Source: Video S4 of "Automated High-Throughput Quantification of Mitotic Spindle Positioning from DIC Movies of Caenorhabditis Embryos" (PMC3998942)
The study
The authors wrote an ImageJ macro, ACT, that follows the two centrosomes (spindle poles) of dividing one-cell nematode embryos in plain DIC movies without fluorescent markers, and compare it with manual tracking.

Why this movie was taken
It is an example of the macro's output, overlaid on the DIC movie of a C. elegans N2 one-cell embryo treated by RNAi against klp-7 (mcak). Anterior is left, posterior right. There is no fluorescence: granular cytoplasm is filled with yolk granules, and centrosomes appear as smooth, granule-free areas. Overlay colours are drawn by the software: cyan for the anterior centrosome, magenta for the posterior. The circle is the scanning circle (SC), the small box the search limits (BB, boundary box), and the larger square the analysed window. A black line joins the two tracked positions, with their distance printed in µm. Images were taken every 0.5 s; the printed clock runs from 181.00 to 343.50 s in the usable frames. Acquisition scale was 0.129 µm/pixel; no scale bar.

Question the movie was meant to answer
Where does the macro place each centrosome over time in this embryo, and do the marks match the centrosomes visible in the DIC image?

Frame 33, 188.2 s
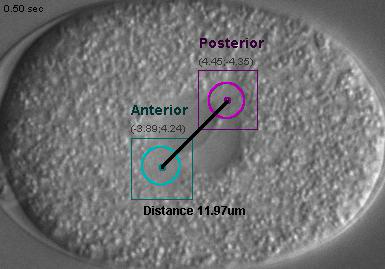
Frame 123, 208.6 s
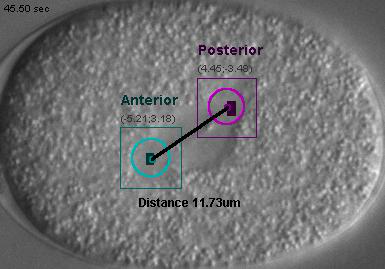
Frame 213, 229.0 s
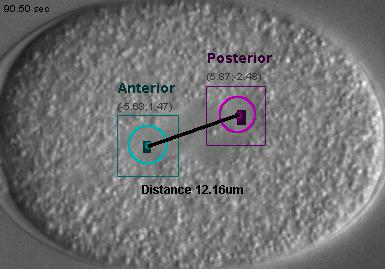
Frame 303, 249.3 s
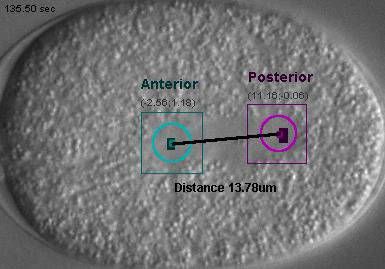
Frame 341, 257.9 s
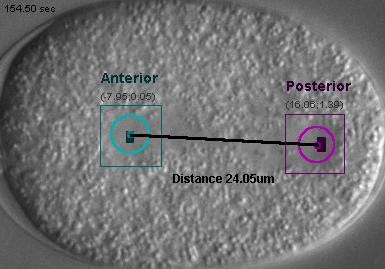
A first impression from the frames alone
The posterior pole's long-axis position moves only in whole pixels, while the other three coordinates use quarter pixels. Seen in frames: dividing the printed coordinates by 0.129 µm/pixel puts every legible posterior long-axis value on a whole-pixel ladder (for example 4.45, 8.97, 11.16, 14.51, 17.09 and 13.87 µm are 34.5, 69.5, 86.5, 112.5, 132.5 and 107.5 pixels). The posterior lateral coordinate and both anterior coordinates take quarter-pixel values. The posterior mark also sits on the inner edge of its search box nearly throughout. Inference: averaging may be degenerate in this one direction because the best match keeps falling at the search limit. That would weaken my Note 19, which treated the edge position as harmless. A one-sided limit could bias spindle length and recoil, which depend on this coordinate, more than rocking, which does not. A rounding rule tied to the posterior circle size is a simpler alternative.

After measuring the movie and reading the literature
Tracker's one-way speed limit distorts spindle snap
The posterior pole's position falls on whole pixels because of how the tracking program lays out its search grid, and in this one embryo the same one-sided grid, which lets the mark move toward the posterior by at most one pixel per frame, turned an abrupt spindle snap into a slow, early ramp.

Limits first: the macro's code was not available, reruns used 1 s rather than 0.5 s steps, no centrosome marker exists, and the distortion was tested in 1 embryo.

In the one-cell worm embryo the spindle is pulled apart along the long axis. In this klp-7(RNAi) embryo the poles separate abruptly. The first reader noticed that the program's posterior mark moves along that axis only in whole pixels.

That is true. Across 344 frames these values share one whole-pixel phase (97% within 0.08 px); the other three coordinates do not. The apparent quarter pixels are probably eighths seen every second frame. The program's own report for another embryo shows integer posterior X beside fractional columns. The ladder appears in 3 of 3 opened movies with tracks, and in one already decoded folder.

The cause is ordinary. Table S2 starts the posterior box one pixel from the last position in X; the other three scans start half a box height away. Whole-pixel steps then keep posterior X on integers and advance the other phases by the fraction of half a box. With one box unit chosen per movie, this fits 4 of 4 tracks, within the sampling alias, and the raw report exactly. No averaging is involved, so that part of the reader's idea is wrong.

The suspicion of a one-sided bias is right here. The posterior pole is tracked backwards, so the one-pixel margin caps posterior-directed motion at 0.258 um/s. From 131.5 to 154.5 s the mark advances 46 px in 46 frames. I registered raw Video S3 and reran the search. With the cap, my version follows ACT to 1 px; with a symmetric box it agrees before the ramp and then departs by 14 px on average. The ACT circle straddles granular cytoplasm at 143.5-147.5 s. The smooth region's border gives an excess near 2 um, from a weak baseline. The free track crosses a 1.5 um elongation threshold at 143.5-145.5 s instead of 138.5 s, and peak elongation rises from 0.78 to 1.1-1.2 um/s. Fig 4D already plots a manual plateau and snap against an automated straight ramp, without comment.

Against a wider claim: wild-type Fig 4C shows no clear gap, capped and free reruns fit equally well outside the ramp, and the anterior rerun fits ACT better without its cap. The free rerun may slip inwards, so its 25 px maximum is an upper figure.

This is a software artefact, not spindle behaviour. It concerns fast posterior movement; effects on later surveys such as PMC5794175 are untested.

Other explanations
(1) Degenerate averaging at the search limit (the reader's idea). Against: the text says the single minimum pixel is taken; integers persist during free steps of -12 to +2 px; fractions follow a clock-like phase. Probability 0.01.
(2) Rounding tied to posterior circle size. Against: posterior Y uses the same circle and is fractional; the phase step follows box height. Probability 0.01.
(3) Display rounding. Against: the raw report has the same integers. Probability below 0.01.
(4) The ramp is real steady movement at 0.258 um/s. Against: 1 px per frame for 23 s, the granular border, the free rerun and the manual curve all disagree. Probability 0.03.
(5) The free rerun slips inwards on the smooth spindle. Partly likely: it falls about 6 px below its plateau near 139.5 s, though the manual curve dips as well. So 25 px is an upper figure; the border (16 px) and the manual curve (roughly 5-6% of length, about 20 px, by eye) still leave a large gap. As the main cause of the mismatch: 0.04.

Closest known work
PMC3998942 (opened; source) is the nearest: it gives the box limits and plots the mismatch. Left as new is only the link between the two: the one-pixel margin as a speed ceiling, and the ladder as its signature. PMC5794175 (opened at matching passages): 42-species spindle survey with an automated tracker (citing this one and another) or manual tracking; no cap mentioned in the passages seen; effect on its data not tested. PMC5707392 (abstract only): pixel locking in particle tracking, positions drawn to pixel centres by fitting error; here the ladder comes from the grid origin. PMC4500558 and PMC12621997 (abstracts only): KLP-7/MCAK biology, no tracking artefact.

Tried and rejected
AGAINST OR UNHELPFUL: (a) My capped anterior rerun follows ACT worse (median 2.0 px; mean 2.6 px off in frames 239-297) than the free one (1.0 px), so anterior harm is not supported and my anterior emulation is imperfect, although half the anterior steps sit at its cap. (b) Outside the ramp, capped and free posterior reruns fit ACT equally well (median 1.97 and 1.98 px): the cap matters only in fast motion. (c) A check gives an ACT posterior speed of 0.32 um/s over 4 s, above the ceiling; this comes from my median filter replacing frame 319 by 297 px instead of the printed 295 px. (d) Wild-type Fig 4C shows no clear gap, and the paper reports a posterior error only 0.20 um above human-human on average. (e) The border measure jumps before 132 s, so its baseline (22 px, SD 20) is weak and only the ramp trend is used.
DISCARDED: first OCR with wrong advances; same-frame registration (r about 0.5). Decoded Video S3 ends at main frame 343, so reruns started there from the ACT position, at 1 s steps with doubled limits.

